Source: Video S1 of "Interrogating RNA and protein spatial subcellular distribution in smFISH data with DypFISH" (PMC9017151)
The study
The authors develop image-analysis tools to measure where mRNAs and proteins sit inside single cells. As one application they deplete PRRC2C, a candidate binding partner of Arhgdia mRNA. Arhgdia encodes RhoGDIα, a regulator of Rho GTPases, so they also test cell migration.

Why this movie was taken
It belongs to the migration test, as one of a pair (control and PRRC2C-depleted). Human umbilical vein endothelial cells (HUVECs), here probably transfected with non-targeting siRNA, were grown as a monolayer in a 12-well plate and wounded by scratching with a 200 µl pipette tip. Live phase-contrast imaging, single panel, no fluorescent marker; grey levels are optical contrast only. One image every 10 min for 16 h (97 frames). No clock or scale bar is printed, and the scale is not stated.

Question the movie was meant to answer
How do the cells of the wounded monolayer behave over 16 h, in position, speed and direction of movement?

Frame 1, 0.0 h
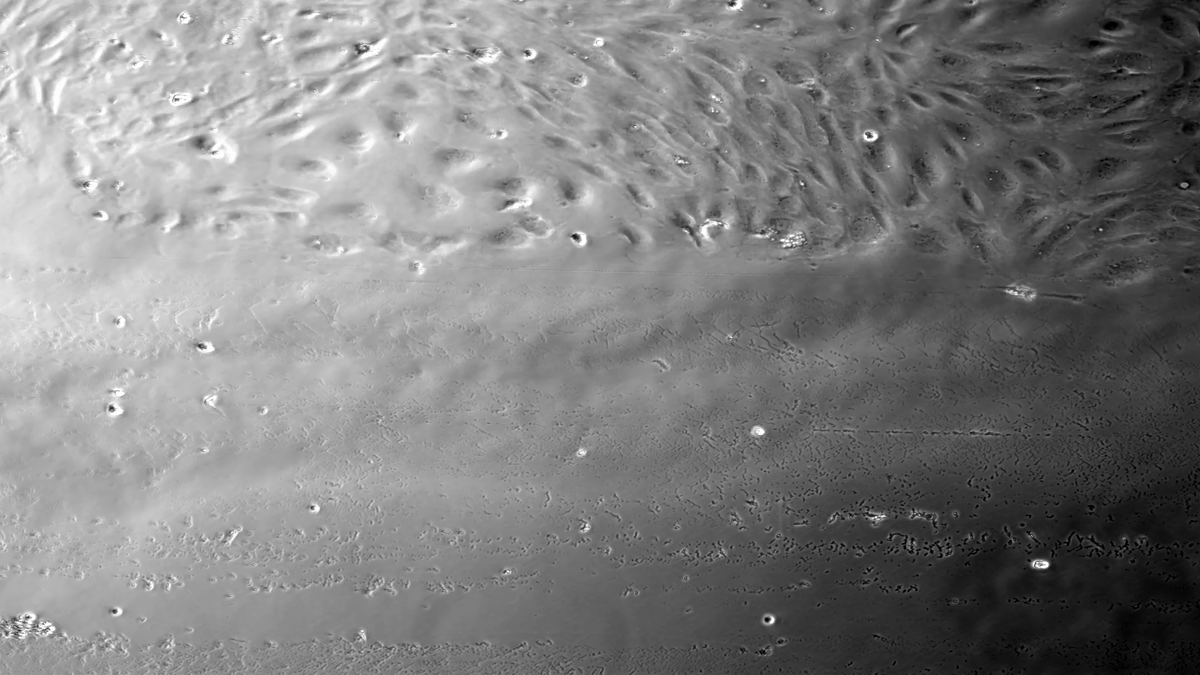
These human umbilical vein endothelial cells form a single-layered sheet, as they do when lining a vessel, and a pipette tip has just stripped part of it away. In endothelium generally, VE-cadherin junctions couple neighbours while integrins grip the matrix. Losing neighbours on one side frees edge cells to polarise: Rac and Cdc42 drive actin-rich lamellipodia forward, while Rho-dependent contractility pulls up the rear. RhoGDIα holds Rho GTPases inactive in the cytosol and shuttles them to and from membranes, so where its mRNA, Arhgdia, is translated could matter for steering. This movie probably supplies the control behaviour against which PRRC2C loss is judged.

The sheet is freshly wounded and has not visibly begun to advance. Its margin is still fairly straight, following the tip's path, and several edge cells look compact and refractile, as expected if they were torn or have recoiled; no broad lamellipodia reach into the gap. Behind them, elongated cells align in swirling streams, densely packed in one stretch, while flatter, more widely spaced cells border another. The bared surface carries streaks parallel to the wound, probably scrape marks and remnants of matrix or cells, plus scattered rounded cells, probably detached or dying. Only one wound margin is in view, so closure cannot yet be judged.

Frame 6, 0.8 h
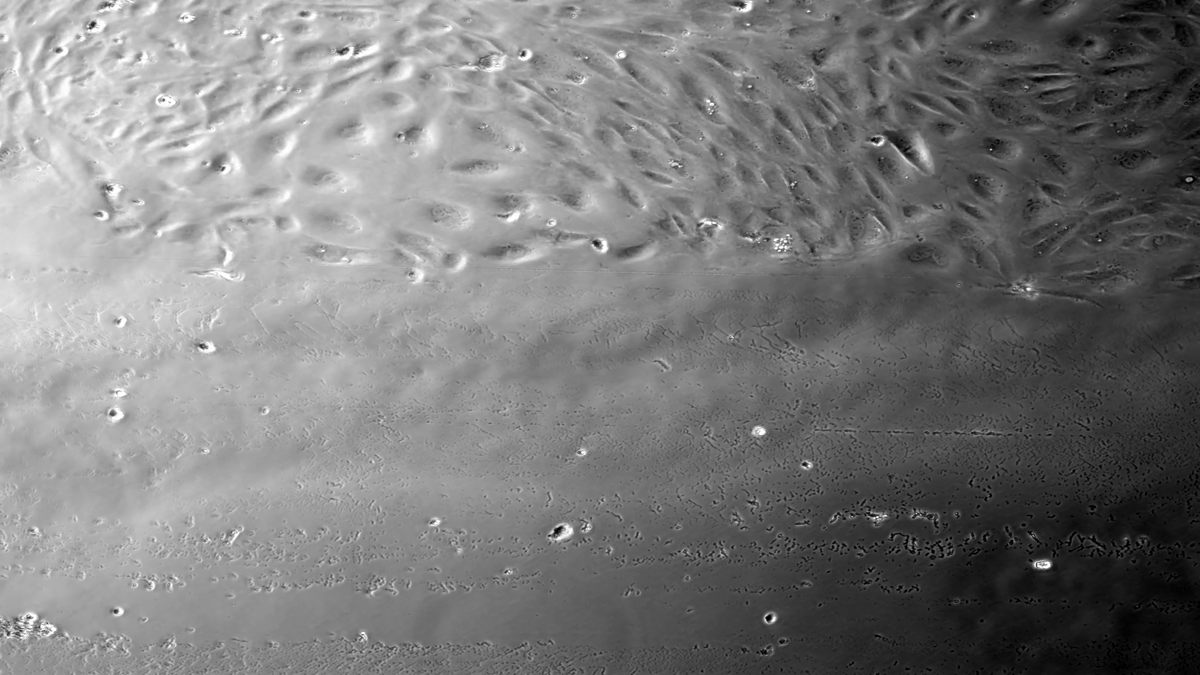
The edge cells are recovering from the scratch and beginning to respread, more than they are migrating. Along the sparse stretch, several cells that were ragged and refractile have flattened by about 0.5 h into smooth ovals lying along the margin. This fits new integrin adhesions and Rac-driven actin spreading replacing the recoil after junctions were torn. The margin there has crept forward by only a fraction of a cell length, while the dense stretch has hardly moved. Marks on the bared surface stay put, so the small gain is not field drift.

A ragged, refractile body appears just ahead of the sparse margin at 0.3 h and stays; by 0.8 h a bright process links it to the edge cells. It could be a settled fragment or a damaged cell. Another rounded cell comes to rest in the gap without spreading. Deep in the sheet, one elongated cell turns strongly refractile at the end, perhaps contracting, losing adhesion or entering mitosis. No coordinated advance is visible yet.

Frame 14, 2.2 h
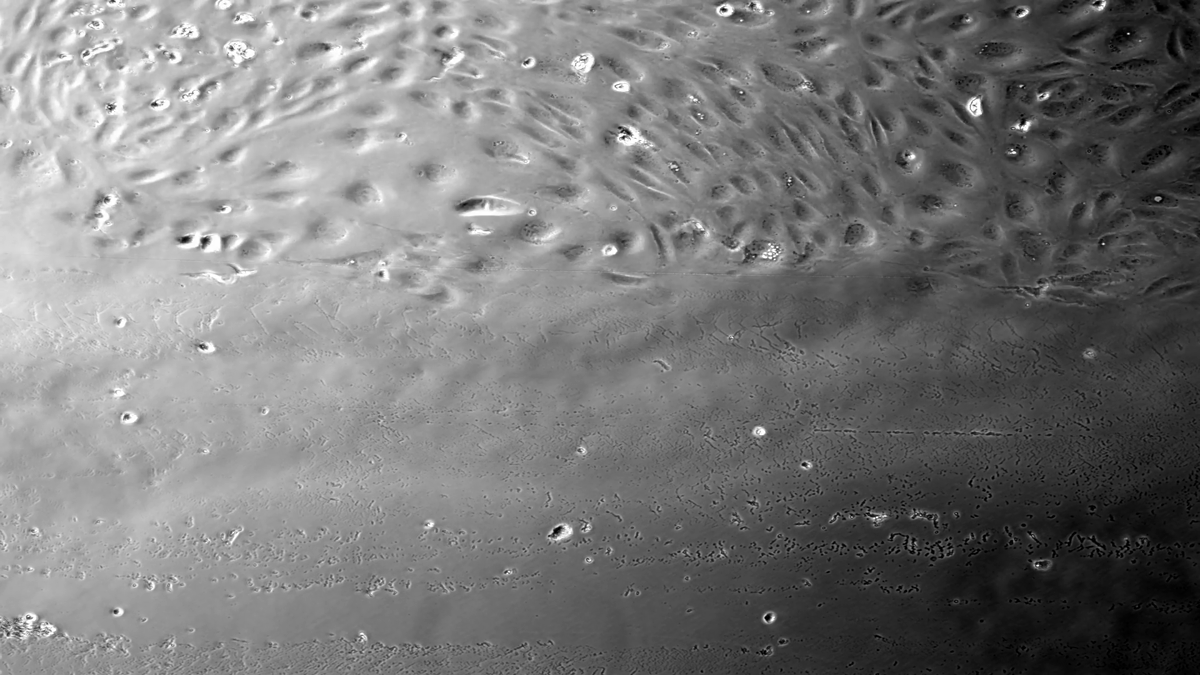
The endothelial sheet is now clearly motile, but its motion is split between the wound and an older stream. In the sparse stretch, cells a row or two behind the margin glide along the edge toward the dense stretch about as fast as they move gapward, while marks on the bared surface stay still. An edge cell beside them does not follow, so neighbours slip past one another. The flow is probably Rac-driven crawling steered by remodelling VE-cadherin contacts, with cells still following their earlier alignment.

Real advance is local: two adjacent edge cells have flattened and moved roughly half a cell length into the gap, and a flat cell now lies slightly ahead of the dense margin.

Some refractile cells are dividing. The deep one is round by 1.3 h and two dark bodies by 1.5 h, which part and flatten by 1.7 h. Just behind the sparse margin, another cell brightens at 2.0 h and is two bodies by 2.2 h. Both had probably committed to mitosis before the scratch. Other refractile cells appear by 2.2 h, including a spindle-shaped one behind the margin; mitosis, contraction and death are all possible for them.

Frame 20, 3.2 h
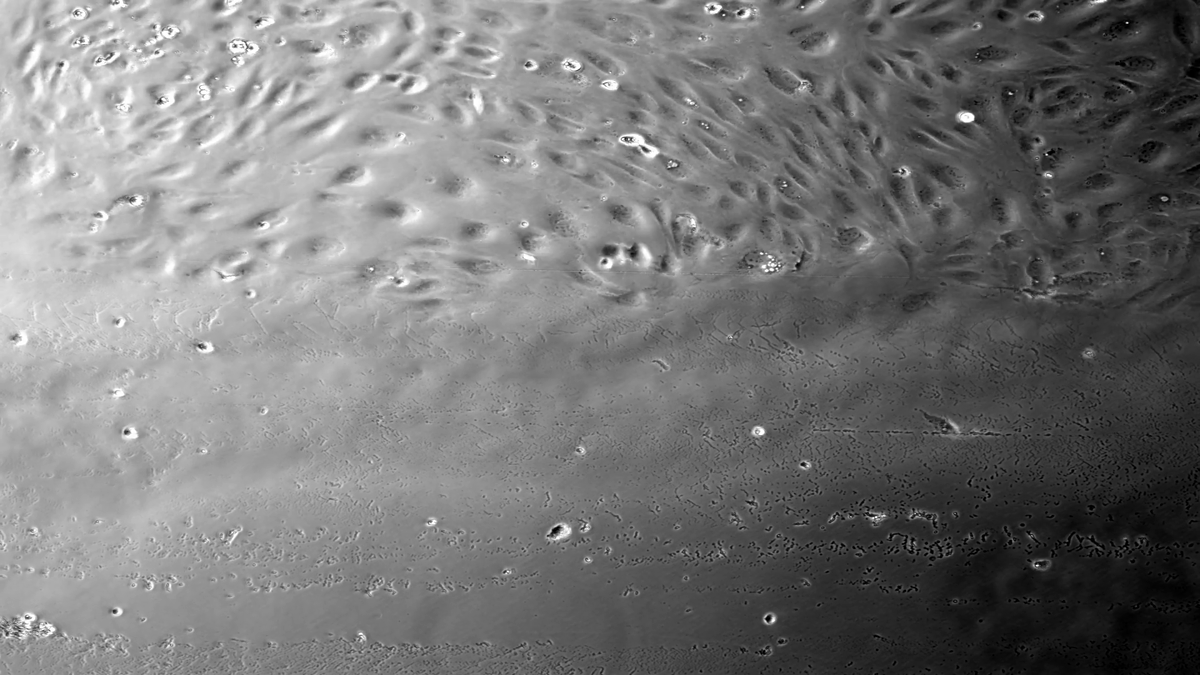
The sheet keeps dividing while its following rows slide. The spindle-shaped cell behind the margin resolves by 2.3 h into two adjacent bodies that flatten side by side by 2.7 h, as expected for cytokinesis and integrin-based respreading. Near the dense margin, another cell rounds at 2.8 h and is a pair by 3.2 h. In the dense stretch, a large round cell of 2.7 h becomes two bodies at 3.0 h, flat by 3.2 h. A deeper refractile doublet stays bright from 2.3 h onward, so it is more probably poorly attached or dying cells than daughters.

Cells behind the sparse margin slide along the wound toward the dense stretch about twice as fast as they move gapward. The sparse margin still gains about a third of a cell length, the dense margin less.

The ragged body ahead of the edge swings a process into the gap at 2.5 h and is gone from there by 2.8 h, probably a loosely tethered fragment or dying cell. An isolated spread-looking cell appears far out in the gap at 2.8 h and shifts too far in 10 min for crawling, so it probably drifted in and is settling.

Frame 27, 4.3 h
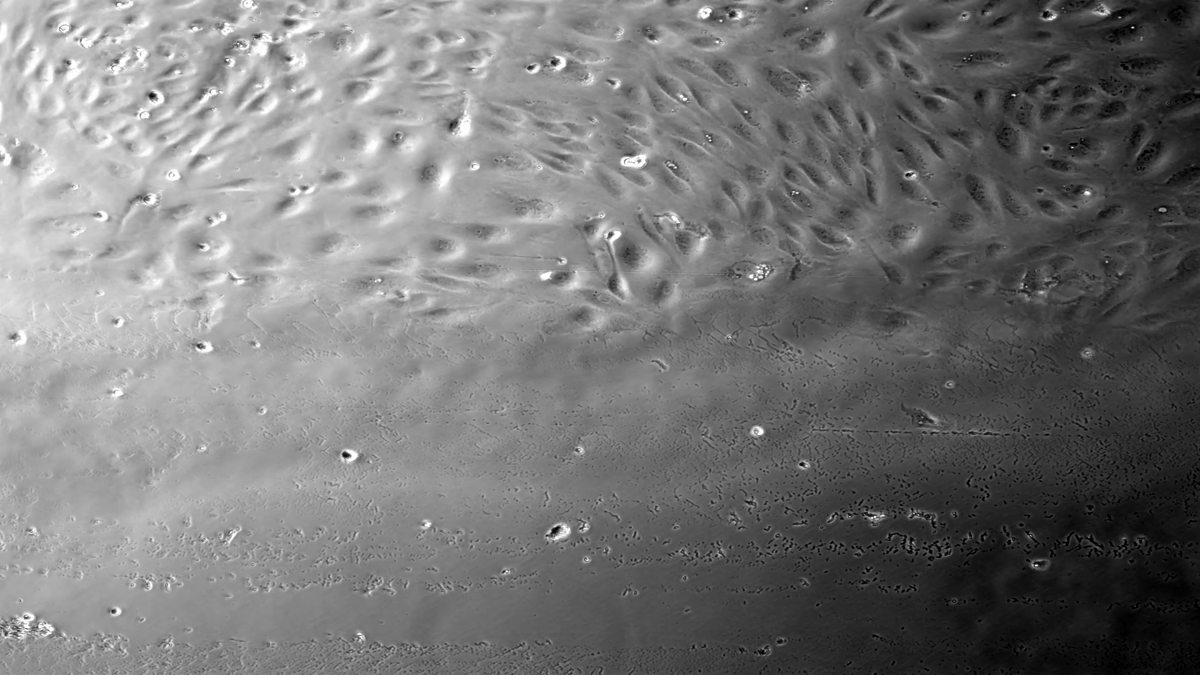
The monolayer keeps dividing as it migrates. In the sparse stretch, a flat cell pulls in at 3.3 h, is round at 3.5 h and is two bodies by 3.7 h; a second, deeper cell begins contracting as the first splits and is a pair by 4.0 h. Both pairs soon flatten, fitting brief mitotic loss of adhesion followed by integrin-based respreading.

Near the boundary with the dense stretch, the pair at the edge loses its refractility, and by 4.0 h a narrow cell there stretches toward the gap, then shortens and bends, as if traction and rear contraction are alternating. A flat edge cell beside it gains slightly. The margin as a whole moves about half a cell length into the gap, while the slide of the following rows toward the dense stretch fades, so more of the sheet's motion now serves closure.

The isolated cell in the gap repeatedly contracts and re-extends while shifting only slightly, so it is probably alive and holding on, though perhaps weakly. A rounded cell elsewhere jumps far in one interval, so it was loose.

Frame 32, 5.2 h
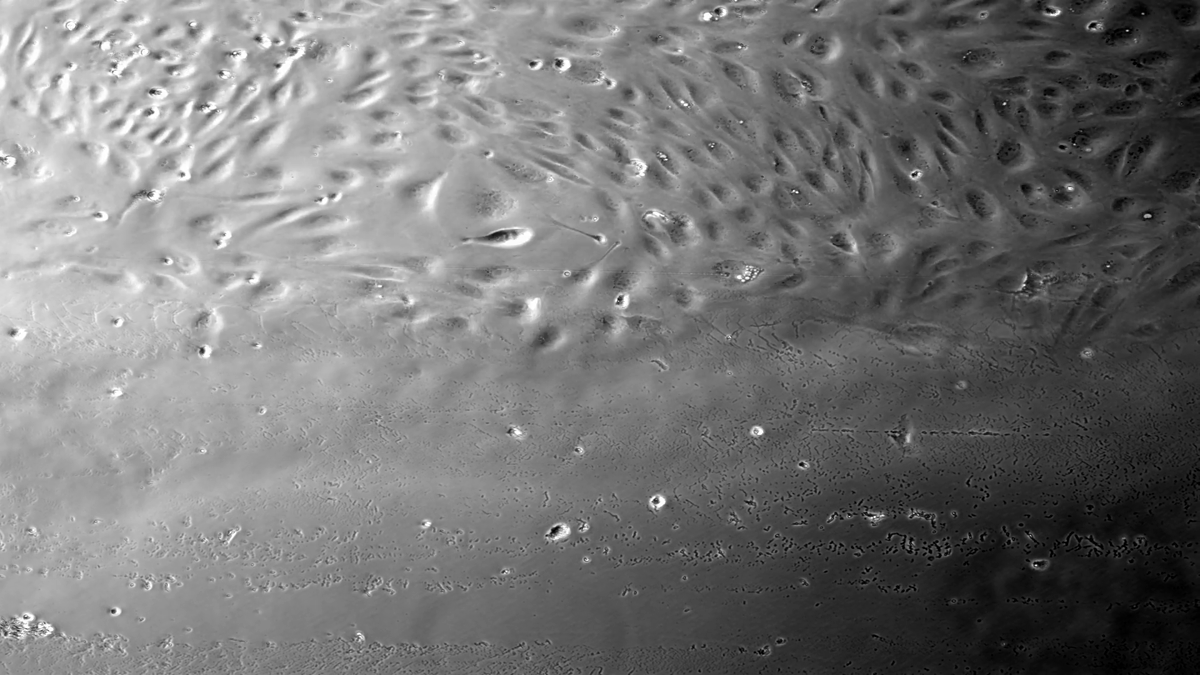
The cells behind the sparse margin are reshaping by extending broad lamellae and pulling in long tails. A large granular cell spreads into a smooth expanse and shifts away from the dense stretch, while its neighbour narrows to a crescent facing it. That fits Rac-driven protrusion meeting a contractile neighbour. Just below, a flat cell trails a thin process at 4.7 h, which shortens stepwise until the cell is a refractile teardrop at 5.2 h. Its body scarcely moves, so this is probably Rho-dependent rear contraction or early mitotic rounding, and not a stride forward.

The narrow cell at the boundary collapses by 4.8 h, leaving refractile bodies. An edge cell beside it crawls away from the dense stretch and slightly into the gap, and the rows behind it now drift the same way, so the earlier stream has reversed here. Farther along the sparse margin, another flat cell pushes ahead. Advance therefore remains piecemeal.

The isolated cell in the gap changes shape and creeps a short way along the scratch, so it is probably alive and holding on, though how firmly is unclear. Nearby rounded bodies relocate abruptly, as loose cells would.

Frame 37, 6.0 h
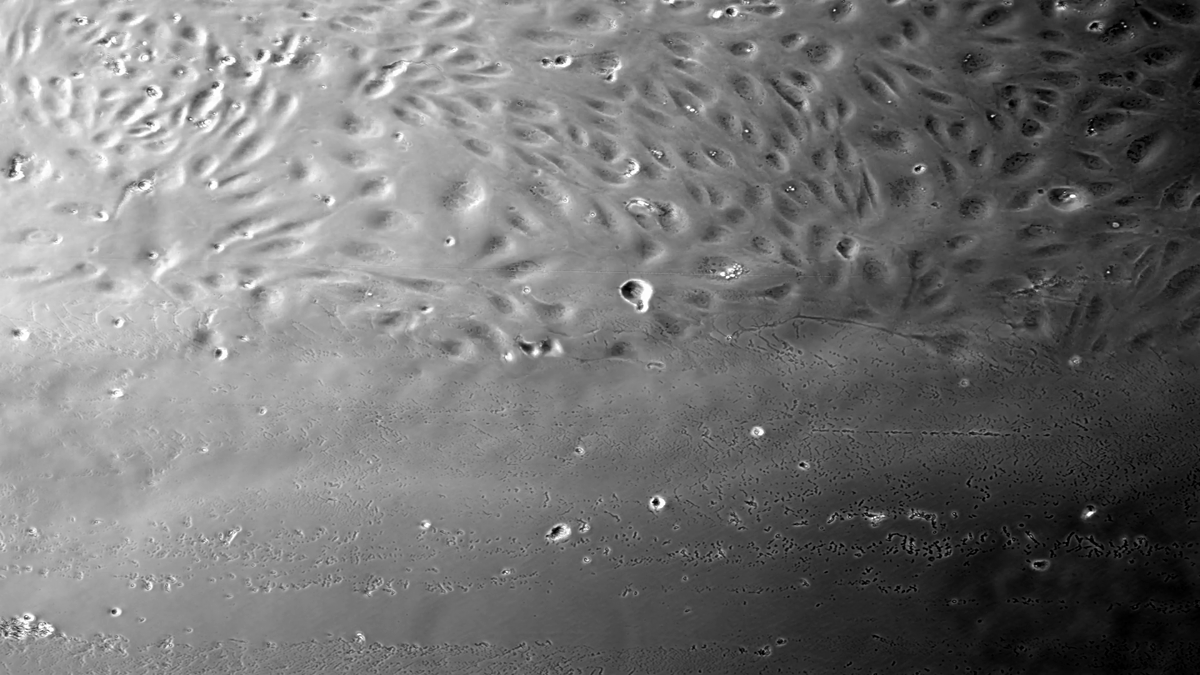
Mitosis is remodelling the sheet, and it now reaches the wound edge. The refractile teardrop of 5.2 h becomes two adjacent bodies by 5.3 h, which flatten by 5.5 h and then separate, so its tail retraction was mitotic rounding and not a migratory step. At the margin, a flat cell contracts by 5.7 h, rounds at 5.8 h and shows clustered bodies at 6.0 h, probably cytokinesis. Its body stays in place, as expected if mitosis suspends crawling. Nearby, a flat cell balls up between 5.8 and 6.0 h; mitotic entry or detachment could explain this.

Beside the dividing edge cell, a neighbour edges into the gap, trailing a thin tail, while the contractile crescent deeper in relaxes into a flat cell. Net advance remains small.

The isolated cell in the gap shifts over two cell lengths by 5.3 h, turns refractile, and is gone from there by 5.8 h. A jump that long in 10 min is too fast for crawling, so it was weakly adherent and came loose.

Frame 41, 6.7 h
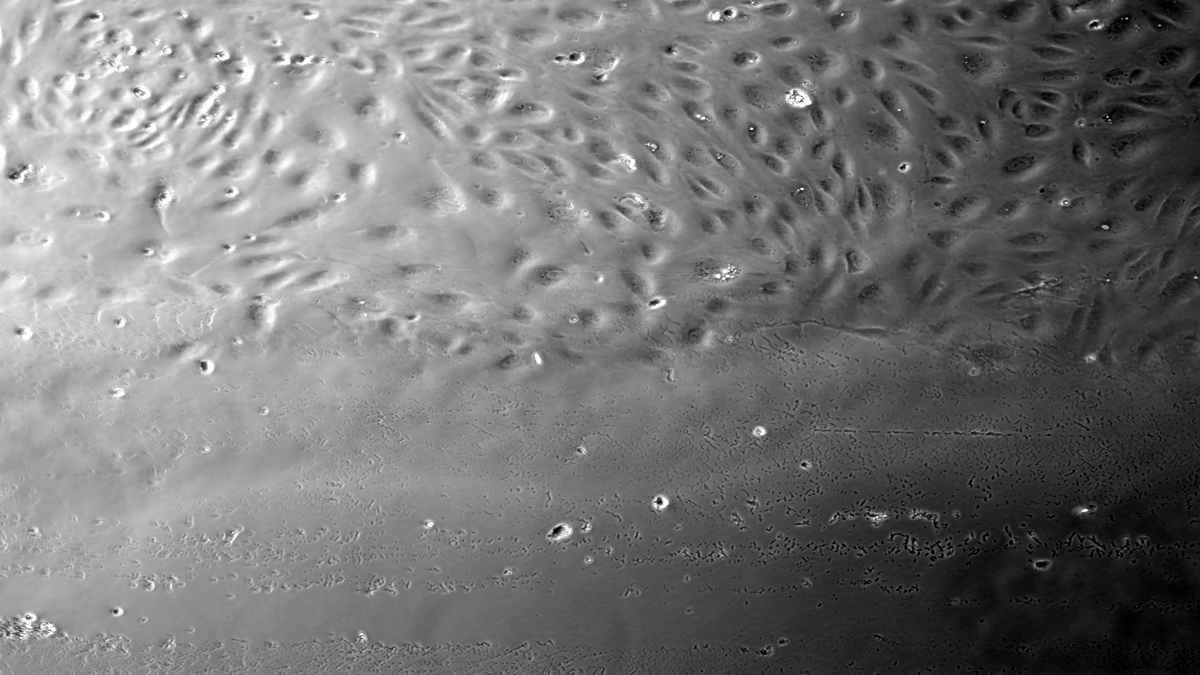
The monolayer keeps adding cells at and near its edge, while its advance stays small. The flat cell that balled up by 6.0 h becomes two refractile bodies by 6.2 h, and these flatten by 6.3 h, so it was entering mitosis, not detaching; a small refractile body persists there. At the margin, the clustered bodies have also flattened by 6.2 h, supporting cytokinesis. A neighbouring edge cell then contracts, becomes a bright spindle at 6.3 h, shows two bodies at 6.5 h and flattens by 6.7 h. Probably both pairs of daughters are rebuilding integrin adhesions quickly, but they mostly repopulate the margin and push it forward only slightly.

Next to them, an edge cell shows a curved rim at 6.2 h and then shifts along the wound toward the dense stretch, as if its rear is retracting. Deeper in the dense stretch, another cell contracts from 6.2 h and remains bright, granular and irregular without resolving daughters. Blebbing death is possible, but so is an unfinished division.

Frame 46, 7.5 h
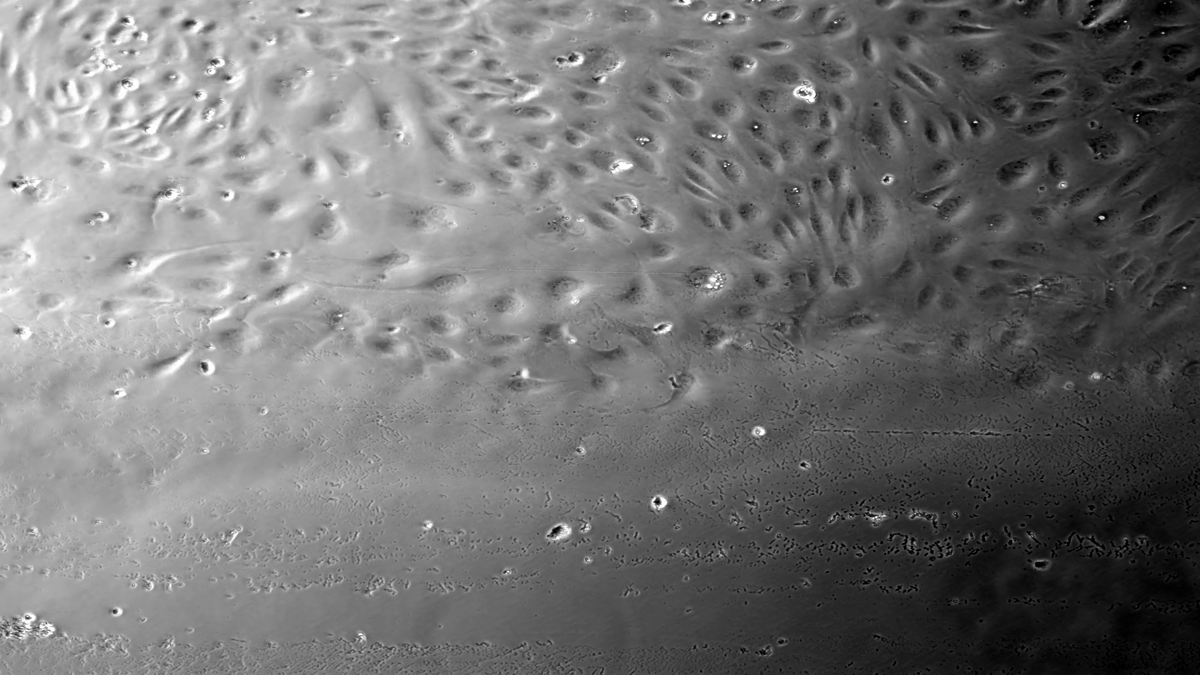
The sheet begins a clearer, though still local, push into the wound near the boundary with the dense stretch. An edge cell there shifts into the gap in small steps, and by 7.5 h it has a dark body behind a broad curved rim facing bare surface, as expected of a Rac-driven lamellipodium on new integrin adhesions. A nearby edge cell, with a refractile body on it, elongates into the gap by 7.0 h, then trails a thin process back along the margin.

Behind them, one cell forms a crescent against its neighbour by 6.8 h, slips past it and flattens nearer the wound by 7.5 h. Another glides along the wound toward the dense stretch, dragging a long tail by 7.3 h: its front is outrunning release of rear adhesions. Following cells therefore still split their motion between advancing and sliding.

An edge cell far along the sparse margin narrows into a bright spindle, perhaps contracting or entering mitosis. A bright irregular cell in the dense stretch still shows no daughters, making death more likely.

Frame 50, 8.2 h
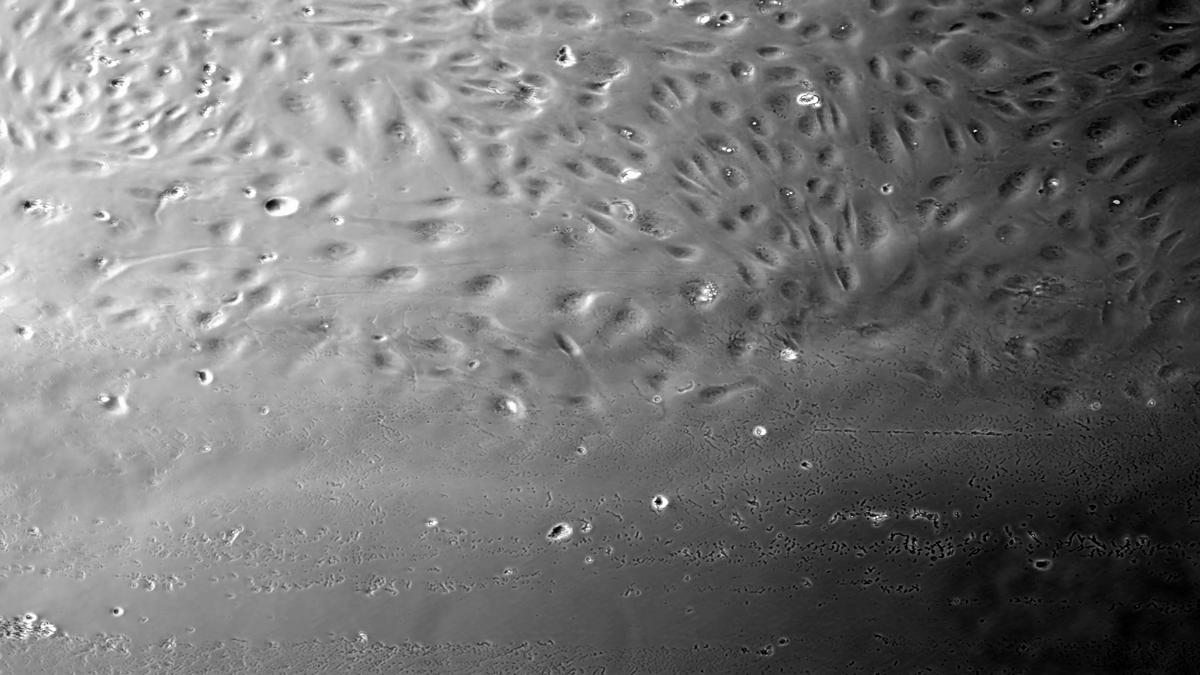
The sheet gains more ground, but its cells hold direction only briefly. The edge cell carrying a refractile body moves another fraction of a cell length into the gap, and a flat cell at the dense margin also advances. The edge cell with the broad rim instead loses it by 7.8 h and stretches along the wound toward the dense stretch. Its lamellipodium probably collapsed and re-formed on another side, perhaps as Rac activity was redistributed.

Behind them, two cells keep gliding toward the dense stretch on long, thin tails, so rear release still lags. Farther along the sparse stretch, the following rows drift the opposite way while also moving gapward, so the sheet is fanning out and no single stream guides it. Near the front, another cell narrows into a spindle angled toward the wound.

Deeper in the sparse stretch, a flat cell contracts by 8.0 h and is strongly round at 8.2 h, probably entering mitosis. The far-edge spindle shortens to a refractile mass, shifted toward the gap; no daughters are clear, so contraction or partial detachment remains possible.

